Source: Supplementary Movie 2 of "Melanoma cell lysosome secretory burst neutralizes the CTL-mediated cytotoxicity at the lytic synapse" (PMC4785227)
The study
The authors put human cytotoxic T lymphocytes (CTL) together with target cells in culture and film or measure what happens where the two cells touch. CTL can release perforin, a protein that makes pores in the target cell membrane.

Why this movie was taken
It belongs to a comparison of D10, a human metastatic melanoma line, with JY, a B-cell line used as a conventional target (filmed separately). Here the target is a D10 cell pulsed with the viral peptide that the CTL recognise. CTL are labelled with TubulinTracker Green (green, microtubules) and were added at the start of recording. Propidium iodide (PI, red) is in the medium at 200 µM; it enters cells through membrane pores and so reports pore formation. Single view, green and red over a transmitted-light image; confocal microscope, 37 °C. The caption says 1 hour, but the printed clock runs from 00:00 to 20:28, read here as minutes:seconds. Scale bar 5 µm.

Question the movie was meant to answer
After CTL contact, does PI enter the melanoma cell, and if so when, where and how strongly?

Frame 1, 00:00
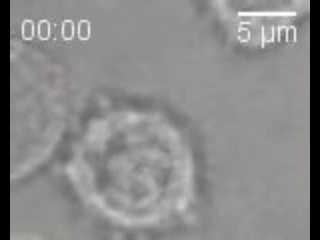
The system is a killing encounter that has not yet begun: a melanoma cell displays viral peptide on its HLA class I molecules, and cytotoxic T lymphocytes that recognise it have just been added. From other work, T-cell receptor engagement makes a CTL form a synapse, and its centrosome usually swings toward the target, although lytic granules can be released before that reorientation is complete. Perforin from the granules inserts into the target membrane and forms pores that let granzymes in and calcium flow through, and the target can answer with rapid membrane repair. PI is normally excluded and brightens on binding RNA or DNA, so its entry here would mark where and when the barrier fails, while TubulinTracker would show the CTL and its microtubule polarity.

The central cell, probably the D10 target, still holds its barrier: it is rounded, about 11 µm across, with a continuous edge, textured interior and no detectable PI. The small projections on its surface are probably ordinary protrusions or blebs. No clearly TubulinTracker-labelled CTL touches it, so this is the pre-contact baseline. The neighbouring cell close beside it, only partly in view, has at most a trace of PI-channel signal, too weak to call permeabilisation.

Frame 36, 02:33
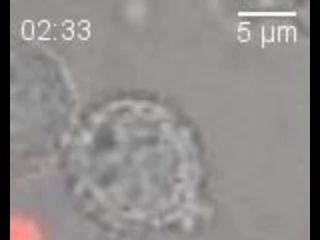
The central D10 cell is still waiting to be engaged, and its membrane barrier holds through these two and a half minutes. No CTL touches it and its interior stays free of PI; the faint flecks at its edge come and go and are not entry. The cell remains active, reshaping its finely bumpy surface and shifting material inside, while one protrusion persists on the side away from its neighbour. Part of the sharper texture comes from a focus change early on.

A CTL passes through the field edge beyond the neighbouring cell. A blurred, unlabelled body there at 00:48 becomes strongly TubulinTracker-positive by 01:02, as expected of a cell sinking into the optical section, then fades by 01:40 and is gone by 01:50. It was probably still settling or drifting, and it formed no lasting contact here.

From 02:04 a PI-positive body comes in at the field edge, and by 02:33 it is bright and lies near the D10 cell without touching it. It is probably an already dead cell or fragment; its cause of death is unknown, but it shows that permeabilised material stains brightly under these conditions.

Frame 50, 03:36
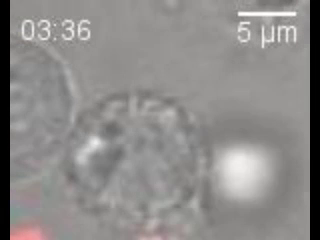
The D10 cell may now be meeting its first CTL, although engagement is not yet established. A smooth round body arrives at its free side, opposite the neighbour, as a faint patch at 03:26 and a bright sphere about 5 µm across by 03:36. Its blurred, lens-like look in transmitted light suggests a cell settling from above the focal plane. It is probably a CTL whose microtubules are still out of focus, since it shows no TubulinTracker signal; an unlabelled cell or a large bleb remains possible.

The D10 interior remains without general PI staining, so no sustained permeabilisation is visible. A weak PI-channel patch gathers at its lower border from about 03:16, but this could be PI-positive material beneath or beside the cell, and it lies away from the new arrival.

Inside, a highly refractile spot appears near the neighbour by 03:16 and enlarges beside dark, vacuole-like areas. This probably reflects moving organelles or vesicles; because it precedes the sphere's arrival, it is unlikely to be a response to it.

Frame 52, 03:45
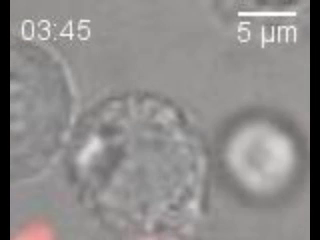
The newcomer is still settling, and the D10 cell has not yet been engaged. Over nine seconds the blurred sphere resolves into a round body about 6 µm across with a paler rim and darker centre, as expected of a rounded cell sinking toward the focal plane. Its centre also shifts by roughly 1–2 µm, slightly away from the D10 cell, and a narrow gap now separates them. It shows no leading edge or flattening against the target, so it is probably drifting passively rather than crawling or adhering. The gap makes a D10 bleb less likely. Its identity as a CTL remains a guess, because TubulinTracker signal is still not evident, perhaps because its microtubules lie above the optical section.

The D10 interior stays free of PI, as expected without a synapse to deliver perforin. The weak PI patch at its lower border does not spread inward, which favours nearby stained material over entry.

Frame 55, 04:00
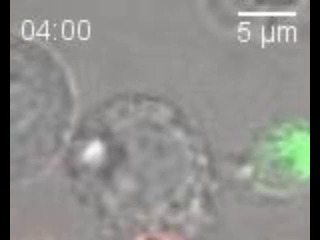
The newcomer is a CTL, which has settled into the focal plane and may be starting to probe the D10 cell. Its TubulinTracker signal is faint at 03:50 and intense by 03:55, a jump best explained by its microtubules sinking into the optical section rather than by new polymerisation. This confirms the earlier guess about its identity.

By 03:55 the CTL loses its smooth, round outline and a faint strand spans part of the gap to the D10 cell. By 04:00 a small refractile knob projects from its target-facing side, probably a CTL protrusion, though D10 material is possible. About 2 µm still separates the knob from the D10 edge, with no clear contact. The brightest microtubule mass lies away from the D10 cell, so the centrosome has probably not turned toward it; the CTL is cut off by the field edge.

The D10 interior remains PI-free. The PI patch at its lower border brightens into a rim-like arc by 04:00, far from the CTL, which favours adjacent dead material over perforin entry.

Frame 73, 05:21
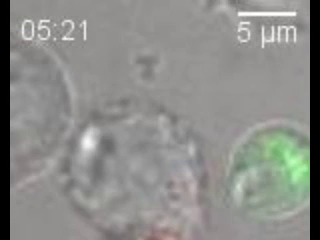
The CTL is probing the D10 cell with brief protrusions but has not formed a stable synapse. The small knob gives way to a short foot at 04:14, then by 04:24 to a thin process about 4 µm long that reaches close to the D10 cell's lower border. By 04:38 it has withdrawn or left focus, and the CTL is round again. This supports the knob being a CTL protrusion. Such speed, with no clear TubulinTracker signal in the process, suggests actin-driven extension. A momentary touch is possible, but no lasting adhesion follows.

More of the CTL comes into view, showing a broad microtubule array around a signal-poor region, probably the nucleus. The brightest mass remains away from the D10 cell, so centrosome reorientation is not evident, and a gap of about 2 µm persists at 05:21.

Faint PI-channel signal appears along the D10 cell's CTL-facing side, strongest low down by 05:21. Similar haze lies outside cells, so pore formation cannot be claimed; the persistent lower patch still favours adjacent stained material.

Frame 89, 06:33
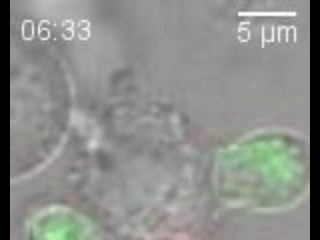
The first CTL is now moving from probing to engagement, probably building an early synapse with the D10 cell. It stays round while the gap narrows, until about 06:19. By 06:33 it has pushed out a broad, blunt front that meets or nearly meets the D10 edge, unlike the thin process it withdrew earlier. Such flattening within about 15 seconds suggests actin-driven spreading after receptor contact, though the blurred D10 border leaves true adhesion uncertain. TubulinTracker signal now extends into this front, but the brightest mass remains toward the rear, so the centrosome has probably not reoriented.

A second CTL settles beside the D10 cell's lower flank: a blurred, unlabelled body at 05:40 becomes TubulinTracker-positive by 05:50 and sharpens by 06:09. Its contact is unresolved.

Faint PI-channel haze lies near the first CTL's contact side, but the D10 interior stays unstained, so no pore formation is detectable yet. The refractile material now reaches toward the neighbour, perhaps as organelles move or the focus changes.

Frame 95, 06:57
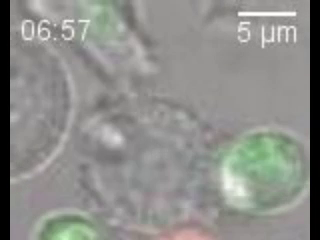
A third CTL arrives beside the neighbouring cell as a migrating cell, while the first CTL rounds up without clearly leaving the D10 cell. The newcomer is a faint haze at 06:33 and a blurred body at 06:38, and by 06:48 it shows an elongated shape with a ragged front. TubulinTracker signal is clear from 06:52, behind a signal-poor front that by 06:57 lies within about 2 µm of the D10 cell's upper surface. This polarised shape suggests actin-driven crawling toward the target, though settling into focus adds to the apparent advance.

The first CTL loses its blunt front by 06:43, but its nearest edge stays almost in place, so it may keep a smaller contact. Its microtubule mass begins to move: centred about 0.6 µm to the far side of the cell at 06:33, it is nearly central by 06:57. This could be the start of reorientation, or a turn of the whole cell. A refractile patch travels steadily from over the D10 cell at 06:38 to over this CTL at 06:57. That path crosses both cells, so it is more likely drifting debris than a ruffle pulled back.

The D10 interior stays free of PI. The lower PI patch now looks like a rounded body bordering the D10 cell, strengthening the case for adjacent dead material.

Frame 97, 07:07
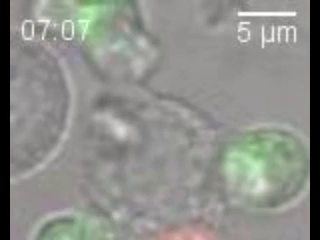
The third CTL now appears to dock on the D10 cell. Its signal-poor, granular front broadens by 07:02, and by 07:07 it abuts the upper surface, where the two outlines merge and the D10 edge becomes a smoother slope. This fits actin-driven spreading and adhesion, perhaps the start of a synapse, though it may yet prove brief. Its strongest TubulinTracker signal stays in the rear, so the centrosome has probably not come forward.

The second CTL pushes a faintly labelled bulge toward the D10 cell's lower flank and appears to touch it. The first CTL stays round, and the centre of its TubulinTracker signal crosses to the D10-facing half. This continues the gradual shift that began about half a minute earlier, so a steady swing of the microtubule array is plausible, although rolling of the cell would look similar. The refractile patch keeps drifting on across this CTL.

The D10 interior remains PI-free, and the haze beside the first CTL fades, which argues against sustained pores there.

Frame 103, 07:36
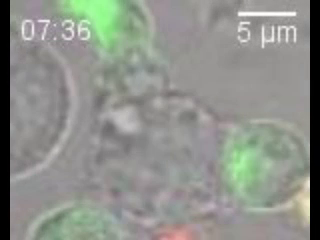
The third CTL is consolidating its contact with the D10 cell. From 07:16 its smooth front breaks into a granular, ruffled foot, which by 07:36 spreads about 5–6 µm across the upper surface. This suggests continued actin-driven spreading after adhesion and makes an early synapse more plausible. Its main TubulinTracker mass reaches forward but stays behind the foot, where label is faint, so the centrosome has probably not docked.

The first CTL now carries its densest microtubules on the D10-facing side, centred about 1.3 µm forward of the cell's middle at 07:36. The mass has crossed the cell in little over a minute, a steady swing that fits early reorientation of the microtubule array, although rotation of the whole cell is not excluded. The refractile patch reaches the CTL's far edge from 07:16 and appears there as a PI-positive body by 07:31–07:36. It is probably dead material passing by, so its path says nothing about rotation.

The second CTL takes its bulge into a smooth outline without backing away; its D10-facing edge lies almost 2 µm farther forward than at 06:57, so its contact is probably growing.

The D10 interior shows no sustained PI staining. Faint haze along its border with the first CTL is too weak to indicate pores, so contact has not yet produced detectable permeabilisation.

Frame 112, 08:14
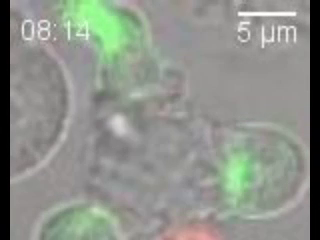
Two CTL now hold the D10 cell at once, and both contacts look more synapse-like. The first CTL keeps its densest microtubules against the D10 side and gathers them by 08:14 into a compact band, while its target-facing side flattens and the gap nearly closes. Because this polarity has lasted over a minute, early centrosome reorientation now seems likelier than passive rolling, though the centrosome itself is not resolved. The bright body at its far edge leaves view by 07:50, so it was probably separate debris.

The third CTL's ruffled foot smooths into a broad, faintly TubulinTracker-labelled front with a sharp, flat boundary against the D10 cell from 08:09. Microtubules are probably extending into the foot, but the main mass stays behind.

A bleb-like protrusion about 2 µm wide appears beside this contact between 08:00 and 08:09 and persists. It could be a CTL ruffle or a D10 bleb. Faint PI-channel flecks there at 08:14 are too weak to show pores, and the D10 interior remains PI-free.

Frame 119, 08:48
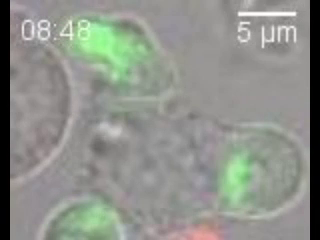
The third CTL is drawing its body up behind its foot, and its microtubules are coming closer to the D10 cell. Its rear moves into view by 08:38 as the cell shortens, probably by actomyosin contraction against an anchored front. The main TubulinTracker mass advances with it and sends a tapered extension forward, ending about 1.5–2 µm from the contact by 08:43. This could be early centrosome reorientation, but forward movement of the whole body explains much of it. The foot turns granular at 08:24, then a straight boundary about 4–5 µm long appears by 08:43, consistent with a flattened synaptic interface being remodelled.

The bleb-like protrusion does not persist as a distinct lobe; it shrinks into a small knob at the contact edge.

The first CTL keeps its microtubule band against its flattened D10-facing side, strengthening the case for stable polarity. The second remains smooth and close.

Despite these contacts, the D10 interior shows no sustained PI rise. Granules may not have been released, or any pores may be too few or too brief to detect.

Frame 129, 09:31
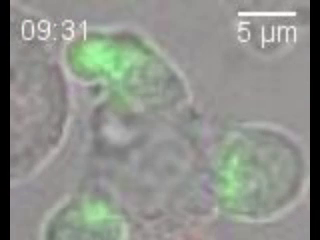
The third CTL is now sending microtubules to its contact with the D10 cell, while most of its array stays behind. From 08:57 a faint TubulinTracker-positive arm runs along the CTL's neighbour-facing side, and by 09:31 it reaches the interface. A bright node holds at the base of this arm from about 09:07; it could be the centrosome, about 2–3 µm from the contact, but this is a guess. The straight boundary breaks up into granular ruffles. A lobe about 2 µm wide bulges from the outer flank at 09:16, then merges into a smooth, broader front by 09:31, consistent with actin-driven spreading.

The second CTL, still pressed close to the D10 cell, gathers its label into a compact spot about 2.3 µm across on its D10-facing side from 09:02, suggesting that it too is polarising. The first CTL's band becomes thinner and patchier but keeps its polarity.

The D10 interior still shows no PI rise. Faint PI-channel fringes at cell borders do not spread inward, so three nearby CTL, at least two in apparent contact, have yet to cause detectable permeabilisation.

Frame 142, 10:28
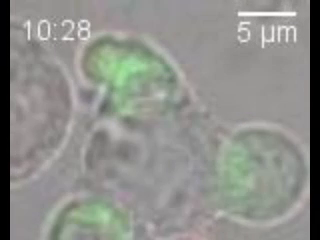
The third CTL is extending its microtubules across its contact with the D10 cell, so its polarity now looks more synaptic, though incomplete. From 09:40 TubulinTracker signal fans out from the narrow arm, and by 10:00–10:19 a second branch runs along the outer flank, so the array wraps around a signal-poor, granular zone, possibly an organelle cluster or part of the nucleus. By 10:28 a broad column joins the main mass to the interface. The rear advances about 1 µm and its signal fades, which fits the array being drawn forward, although focus or bleaching could contribute. The brightest convergence remains about 2–3 µm from the contact, so centrosome docking is not shown.

The second CTL's compact spot spreads into a band beneath its D10-facing side; the first CTL's label dims and broadens but stays polarised.

The D10 cell's neighbour-facing edge rounds beside a dark vacuole-like area by 10:28, perhaps a bulge or focus change. Its interior remains PI-free, so polarised contact has still produced no detectable permeabilisation.

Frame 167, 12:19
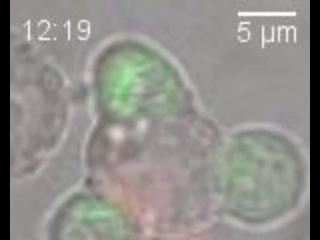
The D10 cell's membrane barrier now appears to fail, most likely because the second CTL has delivered perforin. The D10 interior stays PI-free through 11:55. At 12:00 a trace of PI appears along the border with this CTL; it is clear at 12:04, and by 12:19 it is stronger and grades inward through the lower half, with faint haze farther up. An inward gradient within about 20 seconds fits PI entering through local pores and binding cytoplasmic RNA as it diffuses. The signal remains well below that of the earlier dead body, so permeabilisation is limited so far. The stained body below the D10 cell had almost left view by 11:50, so it could add little here and would not explain the spread.

The second CTL keeps its microtubules on its D10-facing side throughout, as expected of a cell delivering granules there; individual pores and granules are not visible.

The third CTL rounds up while its microtubule column still reaches toward the interface, yet PI does not start there. The first CTL's label dims and becomes more diffuse, perhaps through weakening polarity or a focus change.

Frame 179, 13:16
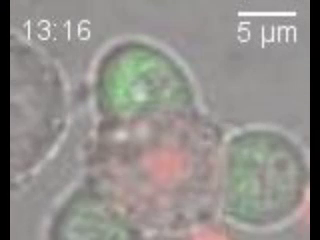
The PI that entered the D10 cell is now collecting deep inside it, which confirms that the barrier was breached. By 12:28 the dye spreads from the second CTL's border through the cell centre. From 12:48 it concentrates there, and by 13:07–13:16 it forms a bright patch about 3 µm across. This fits diffusion followed by binding to nucleic acid in the nucleus, perhaps an RNA-rich nucleolus, since the patch is small for a whole nucleus.

The entry-side streak peaks at 12:28 and falls to about half by 13:00, while the cytoplasm far from it rises to a low plateau. Total PI in the cell levels off at about 12:57. Dye is therefore redistributing rather than still pouring in, as expected if pores opened for about a minute and were then resealed or removed; a focus change could contribute.

The D10 cell becomes more granular, and its neighbour-facing edge turns knobbly from 12:57, perhaps through calcium-driven vesicle traffic or early blebbing. The second CTL's label dims, while the first flattens along a sharp interface about 7 µm long by 13:16. No PI streak marks entry there. The bright PI-positive bodies beyond the first CTL and below the D10 cell are probably separate dead material.

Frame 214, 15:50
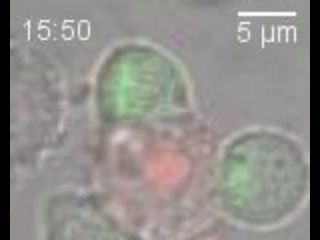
The permeabilised D10 cell is retaining PI in its interior without a second obvious inflow. The central patch brightens modestly and sharpens into a rounded body almost 4 µm across by 15:50, while the cytoplasm keeps a faint, steady haze. This fits continued nucleic-acid binding, probably in the nucleus, after pores were resealed or removed, although slow residual leakage is possible. The cell has not swollen or burst, and its vacuole-like area becomes better defined, perhaps through organelle swelling or repair-related membrane traffic.

The CTL remain polarised. The first rounds up and its interface shortens, yet from 14:33 its microtubules gather into a compact focus beside the D10 cell, strengthening the case for centrosome docking. The third carries a refractile spot to its contact by 14:09, perhaps an organelle or granule cluster; its microtubules form a band reaching the interface. No new PI streak follows either change. The second turns angular and dims, suggesting spreading or a focus change.

The neighbouring cell's already uneven edge becomes ragged from 13:55, perhaps through blebbing or retraction, without clear PI uptake.

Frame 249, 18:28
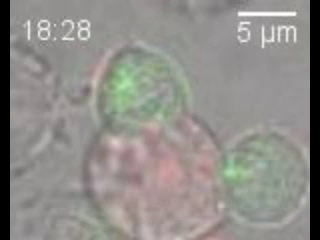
The first CTL now appears to dock its centrosome at the D10 cell. Its microtubule band narrows by 17:07 to a compact TubulinTracker focus, which stays at the interface through 18:28 with faint filaments fanning behind it. This is much stronger evidence for a mature synapse, although granules are unseen. Weak PI-channel signal appears nearby at 17:36 and 18:28 but not clearly at 18:00, so new perforin entry is not established.

The third CTL resolves its band into a node with radiating microtubules, probably its centrosome. It lies about 3–4 µm from the contact, so docking there is incomplete. The second CTL, at whose border PI had entered, loses its sharp outline and by about 17:00 is a dim, blurred disc with faint rings. It has moved out of the optical section and may be detaching.

The D10 cell keeps a width of about 11.5–12 µm, which argues against osmotic swelling, but its surface rounds outward between the first and third CTL by 18:28, through cortical rounding or a focus change. Its central PI patch narrows slightly, stays bright through 18:24, then dims sharply by 18:28. The cell edge sharpens and the first CTL's focus brightens in the same few seconds, so the nucleus probably left the optical section; bound dye should not leave so fast. No strong second inflow follows.

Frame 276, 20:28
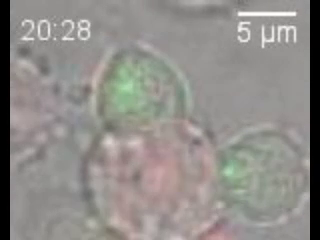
The D10 cell ends the movie permeabilised but intact, with two polarised CTL still attached and no second burst of PI entry. Its central PI patch stays dim, at roughly half its brightness before 18:28, and spreads only slightly, to about 3 µm, while the cytoplasmic haze holds steady. New inflow would have raised both, so slight redistribution of bound dye, with much of the nucleus still outside the optical section, explains this better. The cell stays near 12 µm wide and keeps its rounded surface between the CTL, which argues against progressive osmotic swelling.

The first CTL keeps its TubulinTracker focus at the interface, so its centrosome is probably still docked. The third remains a dome on a broad contact, with its microtubule node 3–4 µm away. The second stays out of focus, so whether it is still attached cannot be judged.

The neighbouring cell's pointed edge becomes blunt and knobbly by 20:28, with faint PI-channel haze; retraction or blebbing is possible.

Overall, PI entry was late, at about 12 minutes, local to the second CTL's border, and limited. Restricted perforin delivery or membrane repair could explain this; the D10 cell's eventual fate is not shown.

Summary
CTL recognise viral peptide on the D10 cell, adhere, and can turn their microtubules and secretory machinery toward it; perforin then opens pores that admit PI. Here the D10 cell stayed PI-free through its first minutes beside CTL. The first CTL came into focus by 03:55, probed, then pressed a blunt front on the D10 cell (06:33); its microtubule mass swung to the D10-facing side between about 06:24 and 07:36. The third crawled in and adhered from 07:07. The second touched at about 07:07, stayed close, and polarised from about 09:02.

PI appeared at the second CTL's border at 12:00 and spread inward by 12:19. The border streak then faded while PI collected centrally by 13:16, probably on nuclear nucleic acid. Total PI levelled off by about 12:57, suggesting brief pores followed by repair. The first CTL formed a compact microtubule focus at its interface by 17:07, probably a docked centrosome, without a clear second inflow. The second CTL blurred out of the optical section by about 17:00. At 20:28 the D10 cell was PI-positive but intact, with the first and third CTL still attached.

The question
Yes, PI enters the D10 cell, once and in a limited amount. Timing is clear: the interior is PI-free at 07:36 and through 11:55, then stained at 12:00–12:19, about five minutes after the second CTL's first apparent touch. The likely site is that CTL's border, where 12:19 shows a streak grading inward. Entry is weak: averaged over the cell, PI plateaus at about a sixth of the brightest dead body, although the central patch reaches about half; 13:16 and 20:28 show no sustained rise. In the companion JY movie, weak PI appeared at a CTL's border about a minute after contact, and after a second burst at 08:28 the whole cell filled to nearly dead-cell brightness within about a minute. This contrast fits a target that admits less PI, but each movie shows one cell, and display scaling may differ. Perforin is inferred, and focus shifts limit intensity comparisons.

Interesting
First, PI entry and the clearest centrosome docking were uncoupled. Entry began beside the second CTL, while the first CTL's later compact focus brought no clear inflow. Granule release may not require full docking, or D10 may resist later hits; with mouse melanoma targets, perforin events varied even though CTL signalled reliably on contact (PMC8410835). Confidence is moderate; imaging labelled granules, a centrosome marker and PI together in 3D would test this.

Second, the PI streak faded within about a minute and total PI stopped rising, as rapid resealing would produce. Calcium signals of perforin events in mouse melanoma cells were similarly brief, with a median of 30 s (PMC8410835). Confidence is moderate, because nuclear binding could also deplete cytoplasmic dye and focus changed. Adding a second impermeant dye after the first entry, imaging calcium, or blocking lysosome exocytosis or ESCRT-mediated repair would test it.

Third, the neighbouring cell turned from smooth at 07:36 to uneven by 12:19 and ragged by 20:28, with only faint haze in the PI channel. The third CTL's rear lay against it from about 09:12, so it could be responding to that CTL or one out of view, or simply retracting. Confidence is low; a wider field with a caspase reporter and CTL-free controls would help.

